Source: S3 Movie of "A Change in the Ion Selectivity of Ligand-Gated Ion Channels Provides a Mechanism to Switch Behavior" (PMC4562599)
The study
The authors work on the neural circuit that controls the response of the nematode Caenorhabditis elegans to touch. They change the ion selectivity of LGC-55, a tyramine-gated chloride channel found in neck muscles, in some head motor neurons and in the AVB premotor interneurons. They put the altered channel back into worms and compare behaviour with that of animals carrying the normal channel.

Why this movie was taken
It is the wild-type reference for the touch assay, to be compared with a similar movie of a transgenic animal. One wild-type worm, with its native LGC-55, moves freely on an agar plate and is touched gently on the anterior half of the body. In the paper's touch assays the stimulus is an eyelash and the animals are young adults. Plain transmitted-light view, grey scale, single panel, with no fluorescent marker. The pale winding lines on the agar are tracks. Frame rate, playback speed, scale and time of touch are not stated for this movie.

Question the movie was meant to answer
How do the head movements and locomotion of a wild-type worm behave before and after a gentle anterior touch?

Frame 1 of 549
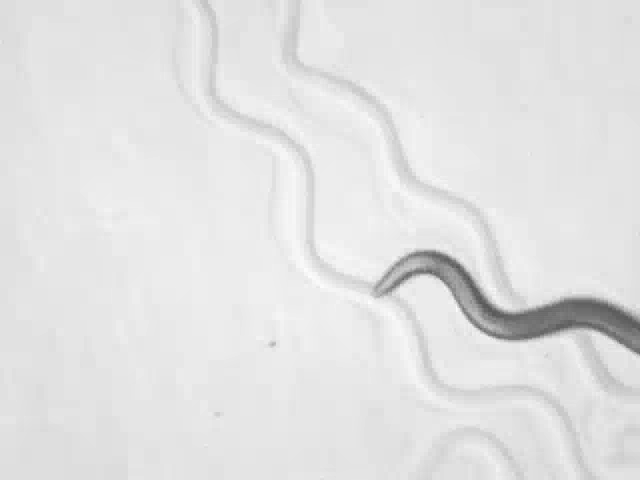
A wild-type worm lies on its side on agar, its body bent in the smooth dorsoventral wave it uses to crawl. Motor neurons contract muscle on one side while the opposite side relaxes; during forward crawling, driven largely by AVB premotor interneurons, bends travel from head to tail and the head swings from side to side. From other work, gentle anterior touch activates the ALM and AVM touch receptor neurons, which inhibit the forward circuit and engage the AVD and AVA backward interneurons. The RIM neurons then release tyramine, which opens LGC-55. Chloride entry inhibits AVB, relaxes neck muscles and quiets head motor neurons, so the head should stop swinging as the animal backs away. The movie tests that coupling with the native channel.

No eyelash is in view, so this is probably the state before touch. The slender, paler end is probably the head, because the darker, gut-filled trunk widens behind it and leaves the field. The neck curves one way and the next body segment the other, so the alternating muscle pattern is intact. Sinuous grooves in the agar record similar undulations from earlier crawling. One frame cannot show direction or whether the head is swinging.

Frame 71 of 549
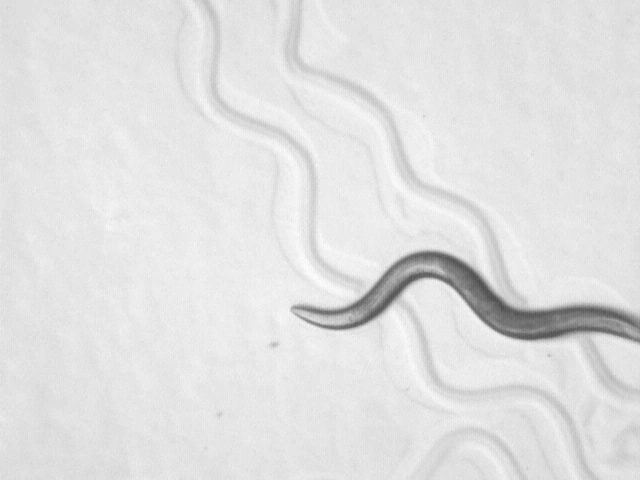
The worm is crawling forward, with its slender end leading and swinging, which supports calling it the head. The head first bends more deeply toward one side, then straightens and curls toward the other, so neck muscles on the two sides are taking turns contracting. Head motor neurons such as SMD and RMD probably drive this alternation.

Each bend made at the front is handed back along the trunk: the crest behind the neck stays almost fixed on the agar while the body slides through it, and the tapering rear is now coming into view. The wave therefore travels tailward about as fast as the worm advances, with little slip. In other work, B-type motor neurons, excited by AVB, sense bending of the segment ahead and pass the wave backward.

No eyelash or reversal appears, so this is the pre-touch baseline. The vigorous head swing suggests little tyramine is acting through LGC-55, though the movie cannot show channel activity.

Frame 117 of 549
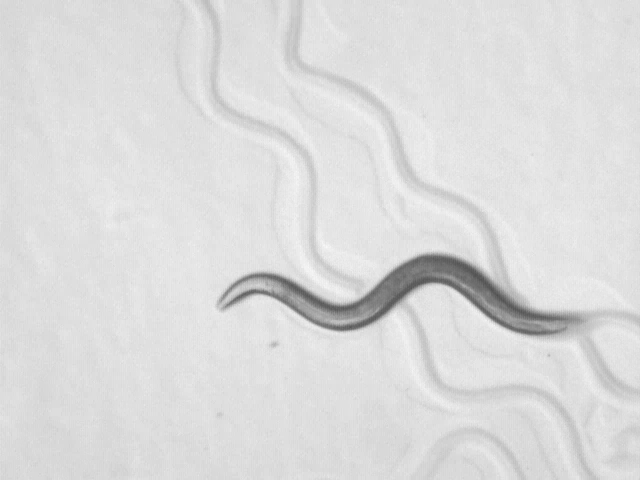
The worm keeps crawling forward, and its head completes another swing from one side to the other. The head first lifts toward one side, straightens, then curls back the opposite way, as neck muscles on one side give way to those on the other. The bend the head held at the start now lies behind it in the neck and anterior trunk, at almost the same spot on the agar, while a new, opposite bend has formed in front. This is how the head steers the path and seeds the wave that the body inherits.

The tail has now come fully into view and slides along the curve laid down by the trunk, leaving a fresh groove. Coordination therefore extends to the posterior muscles, probably through B-type motor neurons under AVB drive.

Head swinging and forward crawling remain coupled, with no eyelash, pause or reversal, so this is still the untouched state, in which little tyramine release is expected.

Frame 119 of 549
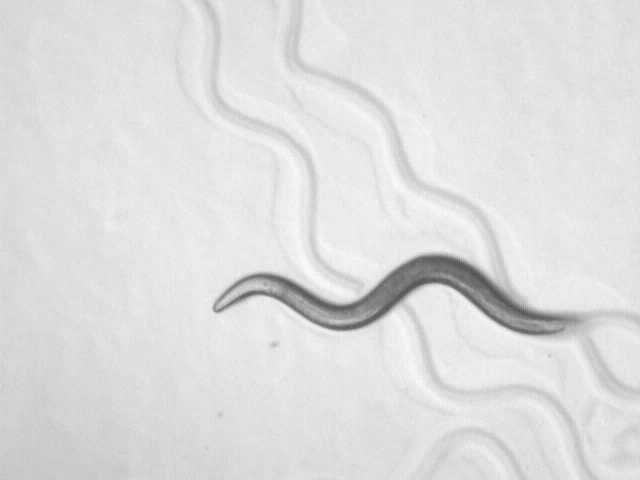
The worm is still crawling forward, and too little time has passed for a new phase of the wave. The nose edges ahead along the curve the head already held, and the tail tip slips forward by a similar small amount, while the crests of the trunk stay in place on the agar. Front and rear advancing together along fixed bends is what low-slip forward crawling predicts, so the forward motor program is still running along the whole body.

The head keeps its bend toward the same side, so the neck muscles on the inside of that curve are probably still the more contracted ones. This short hold is not evidence of tyramine suppressing the head, because even a swinging head looks nearly still over so brief an interval. The nose tip goes from blurred to sharp, through either quick movement or a change of focus, so its apparent lengthening is not a reliable measure of extension.

No eyelash or reversal is visible, so the baseline continues.

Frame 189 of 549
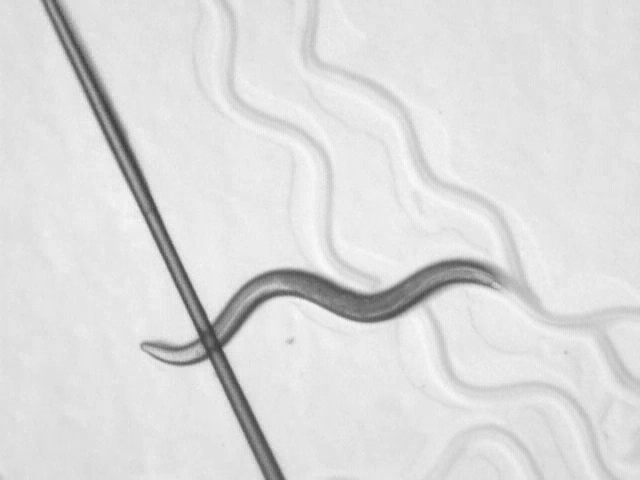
The eyelash has now reached the worm, lying across the body just behind the head, but the animal is still in forward mode. Before it arrived, the head bent deeply to one side, straightened, then curled the opposite way, while nose and tail kept advancing along the wave. As the hair came from out of focus into the worm's plane, the nose still moved ahead beneath it and the neck bend deepened, so the alternating drive to neck muscles, probably through SMD and RMD, had not yet stopped.

The hair and body are both sharp, so contact is likely, though force cannot be seen. In other work, ALM and AVM processes run under the cuticle here, and pressure opens their MEC-4 channels. If that has happened, AVD and AVA, then tyramine from RIM, have not yet produced a visible change. Still to come, if the model holds, are a reversal and a quiet head.

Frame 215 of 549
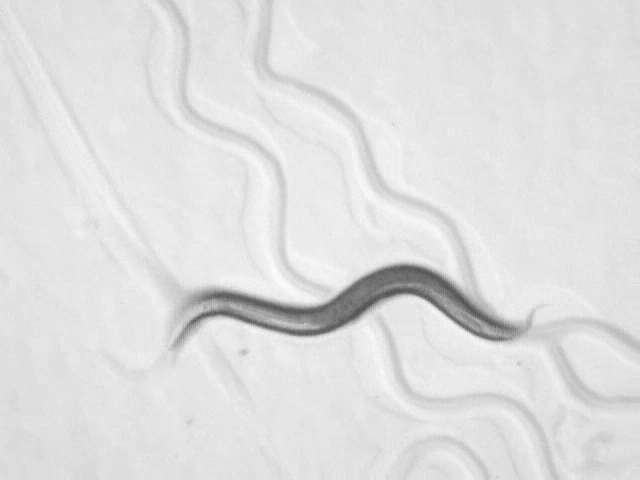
The worm has switched from forward crawling to backing, as expected when touch turns down the forward circuit and AVD and AVA take over. The nose first edges slightly further forward, then retreats while the eyelash is still across the neck, and backing continues after the hair lifts. The contact was therefore real, and a trough in the agar shows that the hair pressed down.

The tail now leads and forms a new bend, while the older crests stay nearly fixed on the agar as the body slides back through them. The wave therefore runs tail to head, probably through A-type motor neurons driven by AVA.

The head loses its curl, straightens, then bends as it is drawn into the crest the anterior trunk had occupied, leaving its own groove ahead of the nose. That bend looks inherited from the body rather than a fresh swing. Tyramine from RIM, relaxing neck muscle through LGC-55, would explain this, but a short passive pull-back could look similar.

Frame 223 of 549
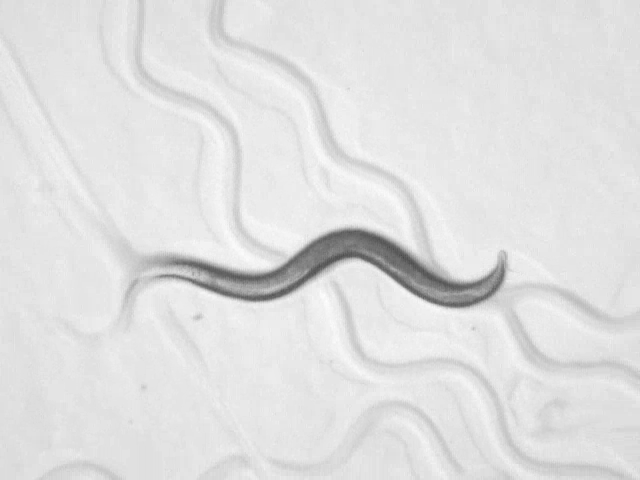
The worm is still backing under its own power. The eyelash is gone, yet the tail keeps pushing rearward and curls into a deeper bend, while the trunk crests stay nearly fixed on the agar and the body slides back through them. That weakens the passive pull-back I allowed for earlier: posterior muscles are actively making a new bend, probably through A-type motor neurons driven by AVA, and the trunk ahead follows the existing wave.

The head does the opposite of leading. The nose withdraws from the hooked groove it had been lying in and straightens as it is drawn into the crest behind it. It adds no swing of its own to either side, and the emptied groove ahead shows no new sideways mark. This fits a neck relaxed by tyramine from RIM acting through LGC-55, with AVB probably inhibited too. The interval is brief, however, so a longer quiet stretch during backing is needed to separate suppression from a pause between swings.

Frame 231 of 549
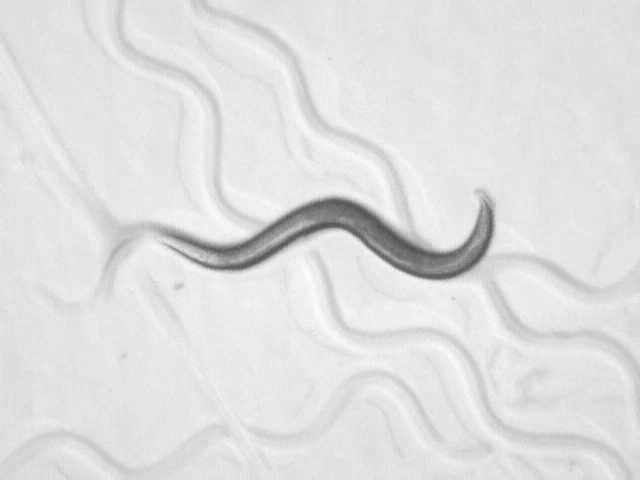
The worm is still backing, and its head is still silent, so the escape program is holding after the hair has gone. Judged against the grooves, because the whole field shifts, the trunk crests stay in place while the nose withdraws along the path it made. The tail pushes further out and deepens the same bend, so posterior muscles on the inside of that curve are still contracting, probably through A-type motor neurons under AVA drive.

The nose has now slid back over the anterior arch and points down its far slope, leaving one smooth, unbranched groove. The head takes up each curve the body left and adds no bend of its own, which extends the quiet stretch and makes a pause between swings less likely. Tyramine from RIM, opening LGC-55 chloride channels in neck muscle and head motor neurons, would explain this, and inhibition of AVB would help keep forward drive off. The movie shows only the behaviour, not the channel.

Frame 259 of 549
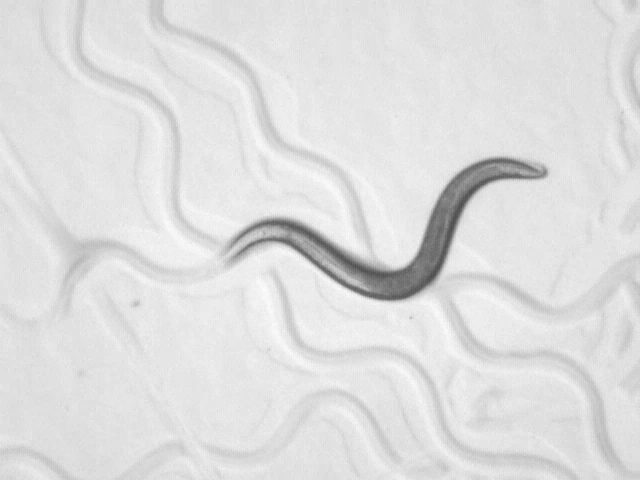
The worm continues its reversal. The posterior body now drives the wave, while the head still follows. The tail unwinds its deep curl, straightens, then bends toward the opposite side, so contraction has passed from the muscles on one side to those on the other. This alternation shows a rhythmic backward program rather than one held contraction, probably carried by A-type motor neurons under AVA drive. Relative to marks on the agar, the trunk crests hardly move, and nose and tail travel back by similar distances, so there is little slip.

The nose has withdrawn through the next bend and onto the flank of the following crest, leaving a single smooth groove. The head changes curvature only as it takes up bends already made by the body. The quiet period since backing became visible now lasts about as many frames as a head swing did before touch, making a chance pause less likely. This supports sustained suppression, consistent with tyramine acting through LGC-55, though neither is visible here.

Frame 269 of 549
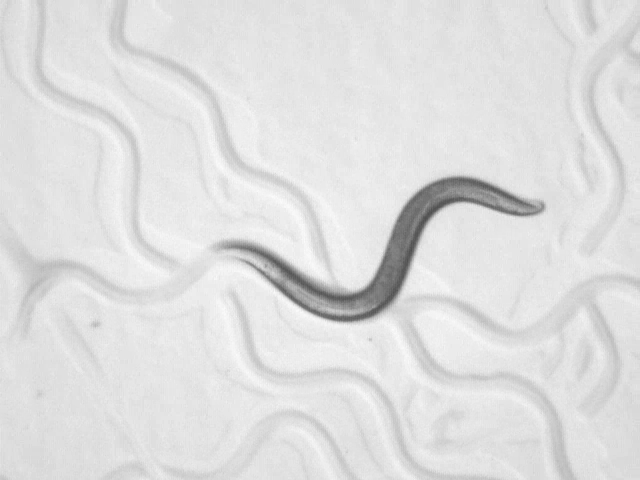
The worm is still reversing with a quiet head, and it keeps a steady pace. Against marks on the agar, it backs about a tenth of a body length in this interval, or roughly one hundredth per frame. That is about three times its forward speed before touch, so backing is a fast escape and not merely forward crawling run in reverse. In other work, a tap triggers reversals about twice as fast as spontaneous ones [PMC8932558]. Sustained AVA drive to the A-type motor neurons would explain the even pace.

The trunk crests stay nearly fixed on the agar, so grip is not being lost. Posterior muscles extend the bend they had just started, keeping contraction on the same side.

The nose has backed up to the top of the anterior arch, leaving a single smooth groove. The head flattens as the neck is drawn through that curve, without swinging to either side. Suppression therefore outlasts the eyelash contact, consistent with tyramine still acting through LGC-55. The return of head swings will be the test of whether suppression ends with the reversal.

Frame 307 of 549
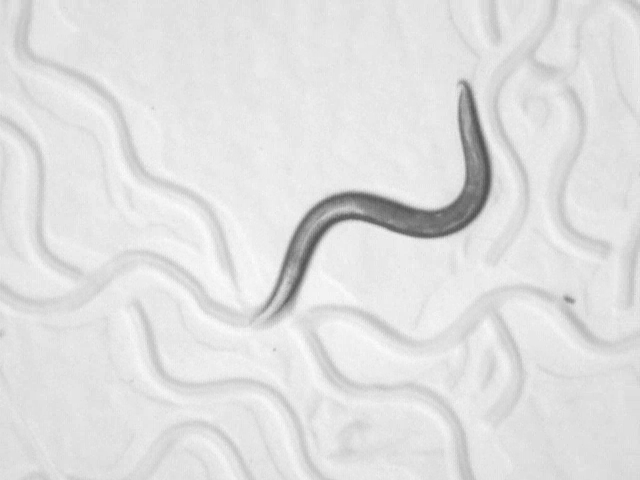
The worm is still reversing, so the backward program is sustained well beyond the touch. Against the grooves, the nose retreats from the top of the anterior arch into the next trough, more than a third of a body length. Backing is quickest in the middle of the interval and about a quarter slower near its end, perhaps a small dip in AVA drive, but it does not stop. The trunk crests stay nearly fixed on the agar.

The tail first curls sharply to one side, then straightens as it pushes on, leaving that deep bend in the posterior trunk. The bend therefore starts in the tail muscles and is handed toward the head, probably through A-type motor neurons.

The head only takes the curvature of the path it slides through, and it leaves a single smooth groove. This quiet stretch has now lasted nearly as long as two pre-touch swings from one side to the other, so a chance pause is unlikely. It fits lasting tyramine release from RIM acting through LGC-55, although the channel's role can be tested only by comparison with altered animals. How the reversal ends is still to be seen.

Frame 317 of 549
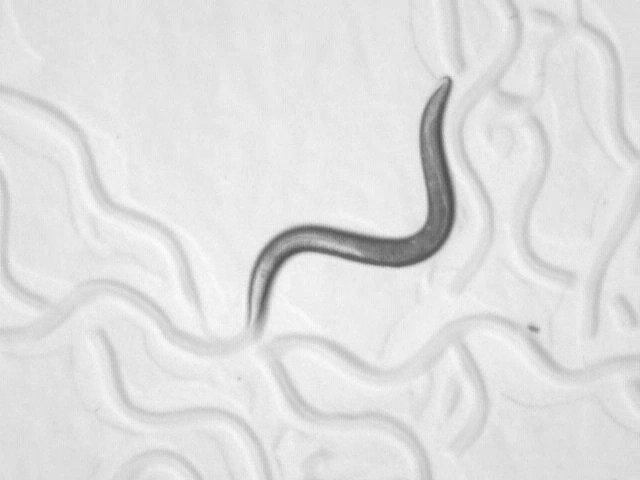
The worm is still reversing, and its backward motor program is moving into its next half-cycle. The tail, which tipped toward one side, straightens and then bends toward the other as it pushes out over fresh agar. Contraction has therefore passed to the opposite row of posterior muscles. This alternation, repeated since touch, fits continuing rhythmic output from A-type motor neurons under AVA drive, and nothing yet signals the end of the reversal.

Against marks on the agar, nose and tail both move back by a little under a tenth of a body length while the trunk crests stay in place, so the push is transmitted with almost no slip.

The head loses the slight curve at its nose and straightens as it is drawn onto the flank of the anterior arch. The groove it leaves remains smooth and single, so this is the path being inherited, not a swing. Suppression is holding with the reversal, consistent with tyramine still acting through LGC-55, although this short step adds little new evidence.

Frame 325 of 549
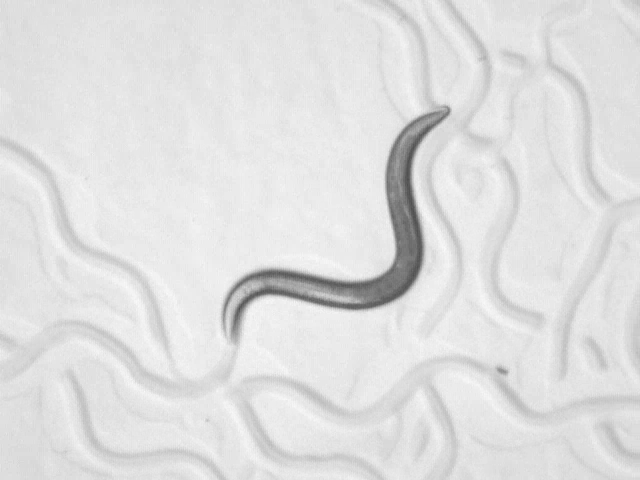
The worm is still reversing, and the tail is now well into the half-cycle it had just begun. Posterior muscles on the same side appear to keep shortening, because the tail turns from a slight tilt into a clear hook as it moves out by a little under a tenth of a body length, at a fairly even pace. This fits sustained AVA drive to A-type motor neurons. The tail is entering an area crossed by old tracks, so a groove edge may help steer it, but the curve extends well into the posterior trunk, which points to muscle.

The nose retreats by about the same distance while the trunk bends stay nearly in place on the agar, so slip remains low. The head becomes more curved only because it is drawn up into the anterior arch, and it leaves a single short groove without sideways marks. Head suppression therefore persists, consistent with tyramine acting through LGC-55, and neither forward crawling nor a turn has begun.

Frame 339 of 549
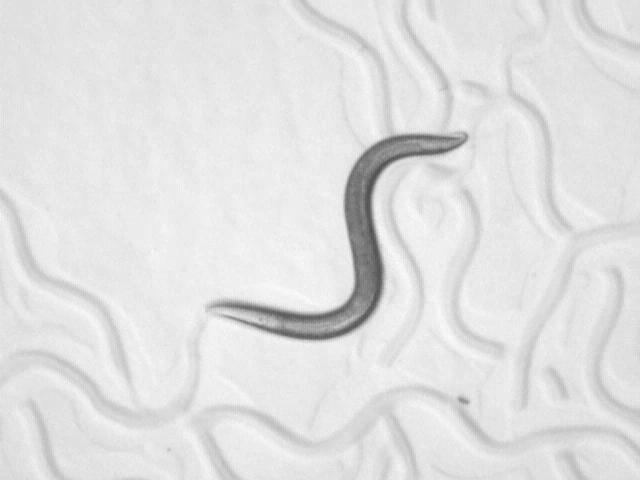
The worm is still reversing. Its posterior muscles carry the current half-cycle further while the head stays passive. Relative to marks on the agar, tail and nose each retreat by about a seventh of a body length, and the trunk crests mostly hold their places, so the tail's push still reaches the front with little slip. Backing is brisk at first and somewhat slower in the last steps. An earlier easing proved transient, so this is not yet a sign that AVA drive is ending.

The hook at the tail grows into a broad bend of the posterior trunk, as it would if contraction were spreading headward through A-type motor neurons. The tail tip itself now straightens and tilts faintly the other way, perhaps the next half-cycle starting, though it is crossing an old track that could deflect it.

The head loses its downward hook and straightens as the nose reaches the top of the anterior arch, leaving one smooth groove. It unbends by following the path, without a swing, consistent with tyramine still acting through LGC-55.

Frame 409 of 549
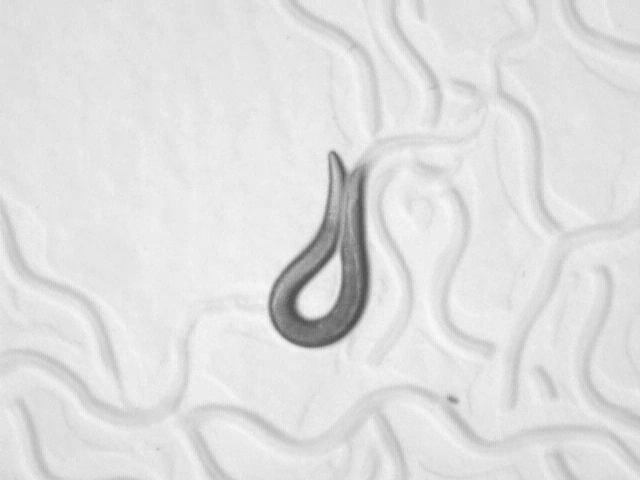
The worm ends its reversal and makes an omega turn, which redirects it away from the touch. Backing slows as the tail curls to the other side (confirming the new half-cycle I suspected). Before it stops, the head leaves its inherited groove and hooks far more tightly than the path behind it. Neck muscles on one side are now contracting actively, so suppression lifts as backing fades.

The tail then withdraws along its fresh groove while the nose curls round to the trunk, slides along it and emerges pointing back past the tail. Forward drive has resumed, probably through AVB and B-type motor neurons, with the bend staying near one place as the body feeds through it.

Falling tyramine action on LGC-55 could release the neck and AVB. In other work, omega turns after anterior touch were always ventral, so the inside of this bend is probably the ventral side, and tyramine acting through SER-2 on GABAergic VD neurons helps deepen it [PMC3614513]. FLP-18 peptide, also released by RIM, raises calcium in neck muscle and could help too [PMC8932558]. None of these signals is visible here.

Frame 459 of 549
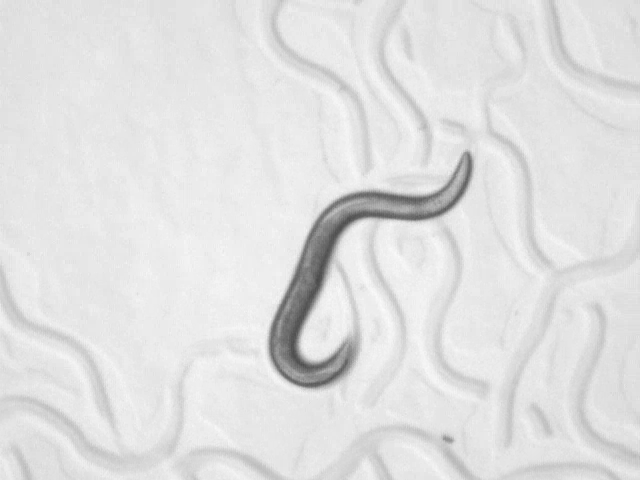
The worm is opening its omega turn and crawling forward in a new direction, with its head swing restored. The head first bends toward the same side as the turn, crossing the groove left by the tail, then straightens and curls the opposite way. Neck muscles on the two sides are alternating again, probably under SMD and RMD control, and one side-to-side exchange takes only about half as many frames as before touch. The head now leads instead of taking up an inherited curve, and its first bend already forms the neck and anterior trunk.

The deep turning bend stays nearly fixed on the agar while the body feeds through it, so it now lies in the posterior body. The tail follows by roughly a third of a body length. Forward speed is about twice the pre-touch value, so AVB drive to B-type motor neurons has probably come back stronger than at baseline. In other work, a strong tap likewise leaves worms crawling forward faster, with FLP-18 peptide contributing [PMC8932558].

Head swings and forward crawling have thus returned together, the recovery expected as tyramine falls and LGC-55 closes, though neither is visible here.

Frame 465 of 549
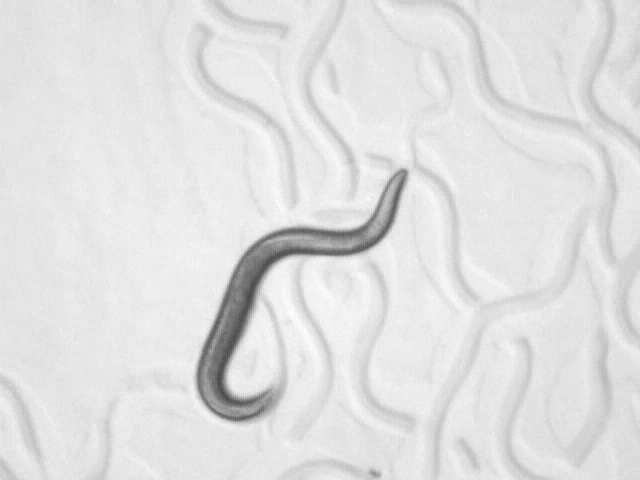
The worm keeps crawling forward out of its turn, and its head begins another swing. Against the grooves, the nose advances by roughly a twentieth of a body length and the tail tip slides along the turning bend by a similar amount. That bend and the neck crest hardly move on the agar, so slip stays low and the forward wave now involves the whole body.

The nose, which had been curling away from the side of the turn, straightens step by step and then tips slightly back toward that side. The bend it had been making is left behind in the neck, as before touch. The shorter muscles on one side of the head are probably relaxing while those opposite begin to contract, driven by SMD and RMD neurons.

This adds another reversal of head curvature to the recovery, consistent with little remaining tyramine action on LGC-55 in neck muscle and AVB. The interval is too short to compare swing rate with the baseline.

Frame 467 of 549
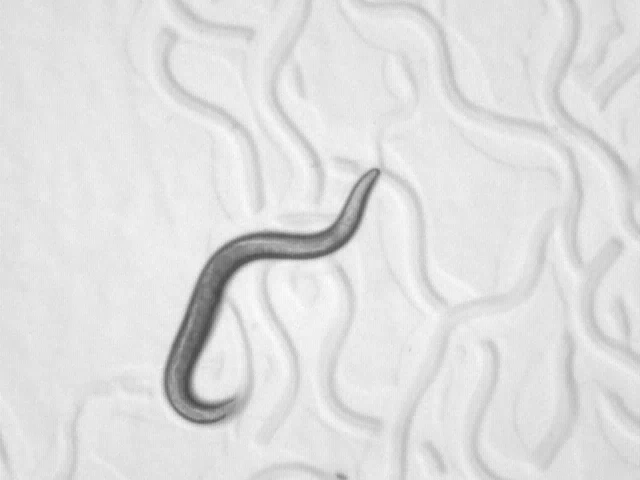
The worm is still crawling forward out of its turn, and too little time has passed for a new phase of the wave. Judged against the grooves, because the whole field shifts, the nose advances by only about one or two hundredths of a body length and the tail tip slips a similarly small distance along the turning bend. That bend and the neck crest keep their places on the agar, so the forward wave still runs the full body with little slip, as expected under AVB drive to B-type motor neurons.

The nose keeps the slight tip toward the side of the turn that it had just begun, perhaps a little further along. This fits the same head muscles continuing to shorten, probably under SMD and RMD control, but the change is too small to count as a separate swing. The recovered state simply persists, with no renewed reversal or head suppression.

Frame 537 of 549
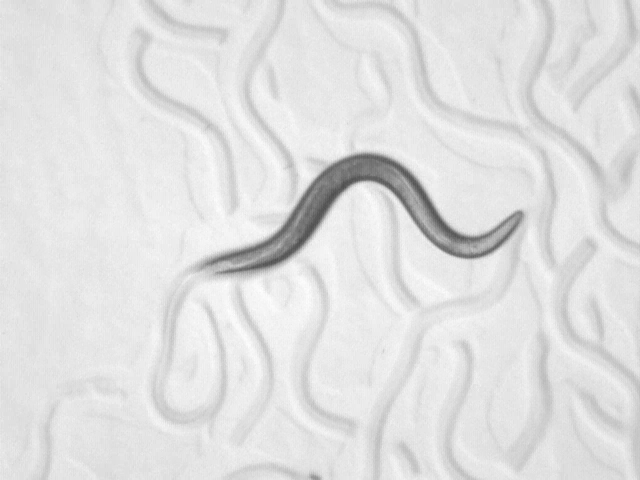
The worm has completed its turn, and the full forward wave now runs from nose to tail. The head finishes the swing it had only begun, curling deeply toward the side of the turn. It then straightens and bends the opposite way. Neck muscles on the two sides are thus exchanging contraction, probably under SMD and RMD control. This swing took about two-thirds to three-quarters as many frames as those before touch, so head rhythm remains faster than baseline, though only a few cycles are available to compare.

The curl made by the head becomes an arch that holds its place on the agar and is inherited by the trunk. Nose and tail each advance about half a body length, again about twice the pre-touch pace, and the tail slides out of the turning bend, leaving it as an empty looped groove. This fits sustained AVB drive to B-type motor neurons, and the quicker pace probably reflects arousal that outlasts the reversal.

Head swings and forward crawling have stayed coupled since the turn, without another reversal. That is expected if tyramine has fallen and LGC-55 no longer holds back neck muscle and AVB, which behaviour alone cannot prove.

